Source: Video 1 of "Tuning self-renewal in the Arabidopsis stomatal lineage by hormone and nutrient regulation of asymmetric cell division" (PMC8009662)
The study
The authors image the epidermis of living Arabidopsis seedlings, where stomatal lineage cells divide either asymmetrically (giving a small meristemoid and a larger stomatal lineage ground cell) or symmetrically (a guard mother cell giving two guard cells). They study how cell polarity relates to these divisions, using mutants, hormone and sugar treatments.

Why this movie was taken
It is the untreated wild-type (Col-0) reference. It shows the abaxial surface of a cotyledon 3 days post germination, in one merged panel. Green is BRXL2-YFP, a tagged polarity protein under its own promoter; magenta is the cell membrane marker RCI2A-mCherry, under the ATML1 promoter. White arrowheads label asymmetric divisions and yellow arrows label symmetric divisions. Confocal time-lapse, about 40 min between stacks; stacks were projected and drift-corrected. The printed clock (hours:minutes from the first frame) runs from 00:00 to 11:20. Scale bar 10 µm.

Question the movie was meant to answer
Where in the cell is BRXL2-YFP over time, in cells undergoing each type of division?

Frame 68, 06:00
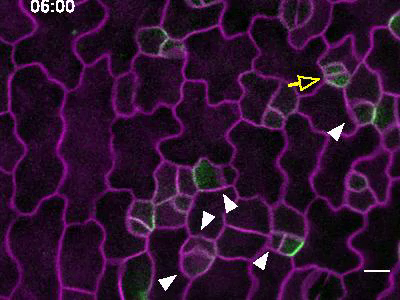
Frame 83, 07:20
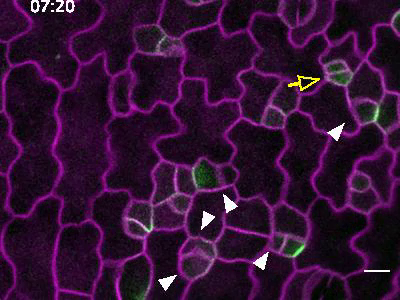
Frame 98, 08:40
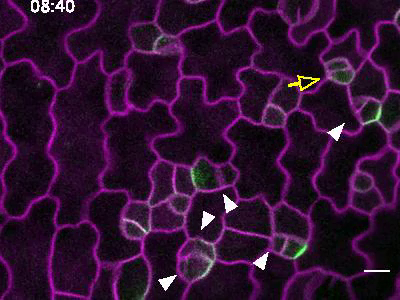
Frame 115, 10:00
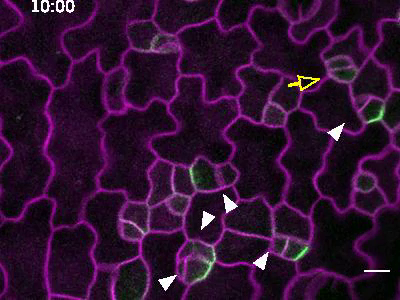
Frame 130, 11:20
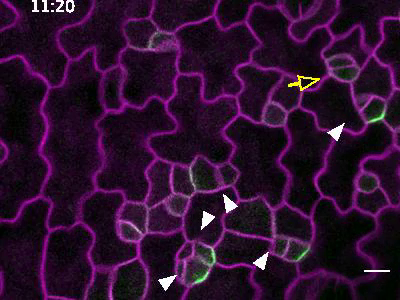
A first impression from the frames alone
Adjoining cells polarise BRXL2 on the same flank and divide asymmetrically one after the other. Seen: both cells gain BRXL2-YFP on the same outer flank from about 07:20, most steeply at 08:40. The lower cell's new wall is faint at 08:40 and complete by 09:20; the upper cell's is faint at 10:00 and clear by 10:40. Both walls lie on the side opposite the BRXL2. Established: sisters of an asymmetric division usually differ in fate and timing, and polarity is mostly treated as cell-intrinsic or directed by the neighbouring meristemoid. Inference: a common tissue-level cue (mechanical, positional or signalling) or polarity passed between cells could align them, and the lag of about 80 minutes would allow the first cell to influence the second. This is one pair, so chance alignment remains possible.

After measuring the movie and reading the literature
Two touching leaf cells polarise alike, then divide
In one pair of touching stomatal precursor cells in a growing Arabidopsis seed leaf, both cells built a patch of the polarity protein BRXL2 on the same outer side and split unequally about 80 minutes apart, but the match in direction is no closer than chance would often give.

Nothing here shows a shared polarity cue. The claim needs many pairs, known lineage and a perturbation; there is one pair, and the single test available did not support unusual alignment.

What was seen is real. In one pair of adjoining lineage cells, BRXL2-YFP builds on the right-hand outer flank of both, and each then forms a wall on the left that cuts off a small daughter. Right-flank signal rises from 34 to 149 in the lower cell and from 42 to 114 in the upper between 03:20 and 11:20. The membrane marker stays balanced, and at the end there are two arcs with a gap between them, so this is neither focus nor one crescent counted twice. The lower wall first appears at 08:40 and the upper at 10:00.

The reader's timing needs changing. The lower cell begins to polarise by about 05:20. The upper cell starts somewhere between 04:40 and 07:20, so which came first is not resolved. The upper cell is polarised before the lower one has a visible wall, so the 80 min between divisions is not time in which the first division set the second axis.

The two crescents differ by 34 degrees. Seven of 35 other pairs of crescents (20%) are at least as close, against 19% for random directions, and a cell in the same field points the opposite way. In favour of a cue, the new walls are within 6 degrees of parallel. Shared geometry could also produce that.

The lower cell had a crescent on this flank at 00:00. Its contrast was zero at 03:20-04:00 and a crescent then returned in nearly the same direction. This was 1 of 4 dividing cells examined: two others had no clear early crescent at their later site and the upper cell is ambiguous. I do not claim memory. Video 2 offered no comparable pair.

The source paper marks both divisions as asymmetric and proposes ground cell-meristemoid communication as a model, but the figures and passages I opened do not measure neighbour alignment. The nearest paper, PMC8512303, already shows that wild-type sisters coordinate whether both divide. Tissue-wide polarity fields and polarity-limited division planes are also known. What is left is an hour-scale record of one presumed sister pair.

I conclude that this is a minority but known event, with alignment explicable by geometry or chance. Sisterhood and cell type are inferred, and cause is untested.

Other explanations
1. Tissue-wide mechanical or positional field (about 20%).
- For: such fields are published; two other late cells point a similar way (318 and 298 degrees).
- Against: a cell about 75 px away (mid-top) points the opposite way (191), and the seven other crescents are scattered (mean resultant 0.32). They were taken at two different times, so this is weak. No force or position was measured.

2. Polarity passed from lower to upper cell (about 6%).
- For: the lower cell divides first.
- Against: the upper cell is clearly polarised by 07:20, before any wall in the lower cell (08:40), so the 80 min between divisions is not the window the reader proposed. Order of polarisation is unresolved. No perturbation.

3. Positional memory of a lost crescent or of the mother's domain (about 8%).
- For: the lower cell's crescent is 315 degrees at 00:00, indistinguishable from zero at 03:20-04:00, then 310-325 from 05:20.
- Against: 1 of 4 cells examined. Two other dividing cells showed no clear crescent at their later site at the start (mid-top 37 at 00:00 rising to 161; lower-right 55 rising to 243), and the upper cell is ambiguous. Those two may simply not have had one to lose.

4. Artefact, or one arc owned by one cell or by neighbours (about 3%).
- Against: gap between arcs, green inside both cells, inward offset, balanced red.

Remainder (about 3%): other.

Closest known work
Nearest: PMC8512303 (opened). Wild-type cotyledon traces, 3-5 dpg, score how often both sisters divide asymmetrically; the observed frequency differs greatly from independence, spacing divisions are rarer when the sister amplifies, and this needs EPF2 and BASL. Same: both sisters dividing, same tissue and age. Left as new here: hour-scale order and crescent directions in one (presumed sister) pair.

- PMC6109230 (opened in passages): ectopic BASL reveals a proximodistal field; states that BRXL2 has a proximal bias, is deflected by stretching, and is overlaid by spiral polarity switching. Same: coordinated direction. Differs: pooled vectors, not a dividing pair.
- PMC10328556 (opened in passages): the polarity domain limits division orientation, which accounts for walls opposite the crescents.
- PMC8009662: source, opened in passages.
- Not opened: PMC13342852 (force-oriented symmetric divisions, search result only). Bringmann and Bergmann 2017 and Robinson 2011 were not found in the searches and are known only through citing papers.

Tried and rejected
- Alignment beyond chance: tested, not supported (7 of 35 other pairs as close).
- My earlier statement that the lower cell polarised before the upper: withdrawn after bootstrap; the upper cell's contrast wavers and its onset is uncertain.
- Return of a lost crescent as a general behaviour: 1 of 4 cells, so not claimed. The mid-top cell's high value at 270 degrees at 00:00 is the white arrowhead and was ignored.
- Crescent directions in checks used wrong centres for several comparison cells; only a check is used, checked on its overlay.
- Upper-cell segmentation failed at 00:40, and its box partly meets an arrowhead at 00:00.
- Star-shaped junction at left as a second aligned pair: ownership not resolvable, not counted.
- Video 2: a pair at lower left had a crescent in one cell only. At upper left one cell's crescent fades while another appears on a different wall, in an adjoining cell; not a matching pair.

